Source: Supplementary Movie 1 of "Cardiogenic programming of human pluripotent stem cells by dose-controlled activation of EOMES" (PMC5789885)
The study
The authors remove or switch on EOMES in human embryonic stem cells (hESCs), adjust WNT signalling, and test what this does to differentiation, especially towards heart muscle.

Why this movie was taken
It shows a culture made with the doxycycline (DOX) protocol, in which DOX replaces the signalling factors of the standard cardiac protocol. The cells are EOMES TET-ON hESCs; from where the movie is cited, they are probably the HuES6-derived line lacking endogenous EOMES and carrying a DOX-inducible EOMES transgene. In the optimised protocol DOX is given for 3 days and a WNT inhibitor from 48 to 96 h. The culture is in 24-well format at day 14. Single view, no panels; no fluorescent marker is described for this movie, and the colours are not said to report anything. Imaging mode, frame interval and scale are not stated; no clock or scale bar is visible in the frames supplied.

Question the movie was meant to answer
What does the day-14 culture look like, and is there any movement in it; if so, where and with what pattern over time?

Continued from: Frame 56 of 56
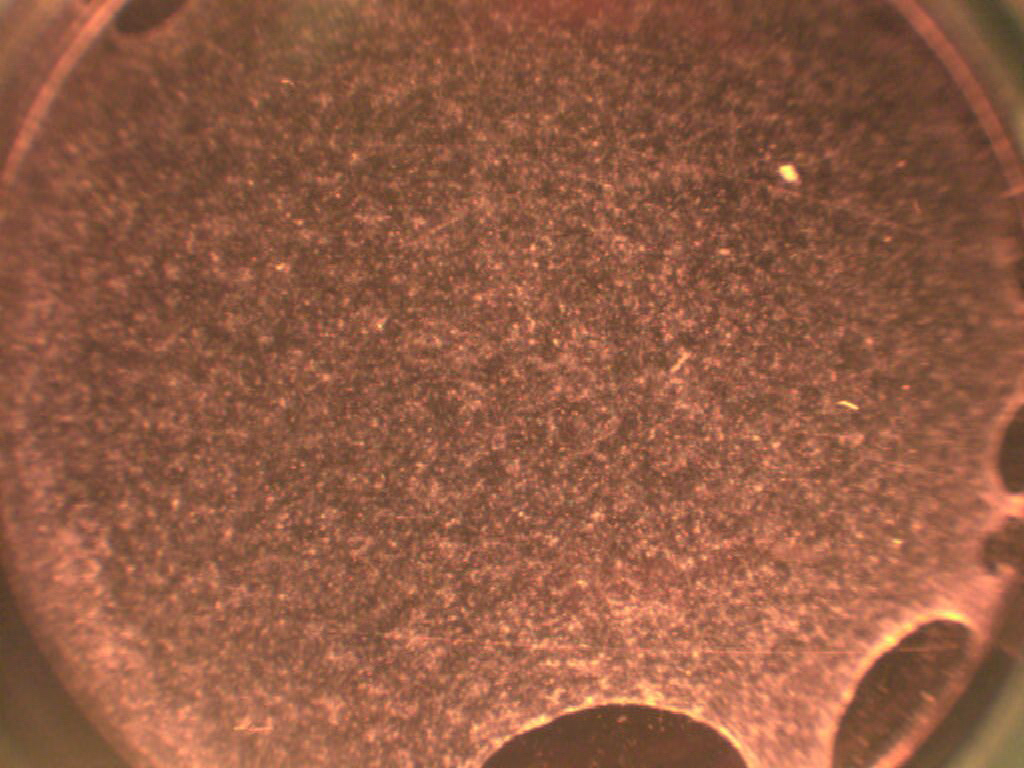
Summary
In this protocol, DOX switches on the EOMES transgene in hESCs in place of added signalling factors. EOMES normally helps launch cardiac mesoderm, partly by activating MESP1 genes (PMC10622880), and the later WNT inhibition should steer that mesoderm toward heart muscle. Cardiomyocytes formed this way would release calcium, shorten their sarcomeres and pass excitation through gap junctions.

By day 14 the cells form a nearly continuous, finely granular sheet (frame 1). It is attached around the well wall and opens near the wall into rounded gaps with bright, probably thickened rims and narrow bridges.

The sheet beats throughout frames 1 to 56. The movements are small, from well under a thousandth of the well's width to about two and a half thousandths, so they are hard to see by eye. The neck of tissue between the two large gaps swings toward the wall (near frames 7, 25 and 44) and back (near frames 16, 34 and 52). Contraction travels as waves. One set spreads from a centre between the largest gap and the thicker wall band, with a hooked front that turns clockwise in this view. Another comes from near the opposite edge, and the two meet in between. The wall stays still. Times in seconds are unavailable.

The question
The movie answers this well. The culture is a nearly confluent, anchored sheet with gaps near the wall, and it moves rhythmically over most of its area, not in separate patches and not all at once. The main rhythm is about 18 frames per beat, with just over three beats in the movie. Around the hooked centre the cycle is less regular: fronts leave near frames 3, 26, 39 and 53. Fronts cross roughly a hundredth of the well's width per frame. Rhythmic, spreading shortening with release strongly supports coupled cardiomyocytes; the movie has no marker that proves their identity. Beats per minute and true wave speed cannot be given without the frame interval.

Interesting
1. The hooked front keeps its place and handedness over several beats, and its inner end curls back to the centre before the next front leaves. This suggests re-entry, a self-sustaining spiral wave, as has been induced in sheets of atrial-like cells from hESCs (PMC5509676). I am moderately to highly confident in the curved wave, less in re-entry, because strain lags voltage and a pacemaker beside a slow patch could look alike. Voltage or calcium imaging would test it.

2. A second set of waves comes from near the edge opposite the large gaps and keeps an even beat of about 18 frames, while the hooked centre quickens from about 23 to 13 or 14 frames. I am fairly confident that there are two sources, less about what the second one is, since it may lie outside the view. Imaging the whole well would show it.

3. The rim of the largest gap, on the side nearest the hooked centre, creeps toward the wall until about frame 33 and then moves away from it. Sustained tension from frequent beats might pull it. Confidence is low, because the movie is short. Longer recording with and without a myosin inhibitor such as blebbistatin would test this.

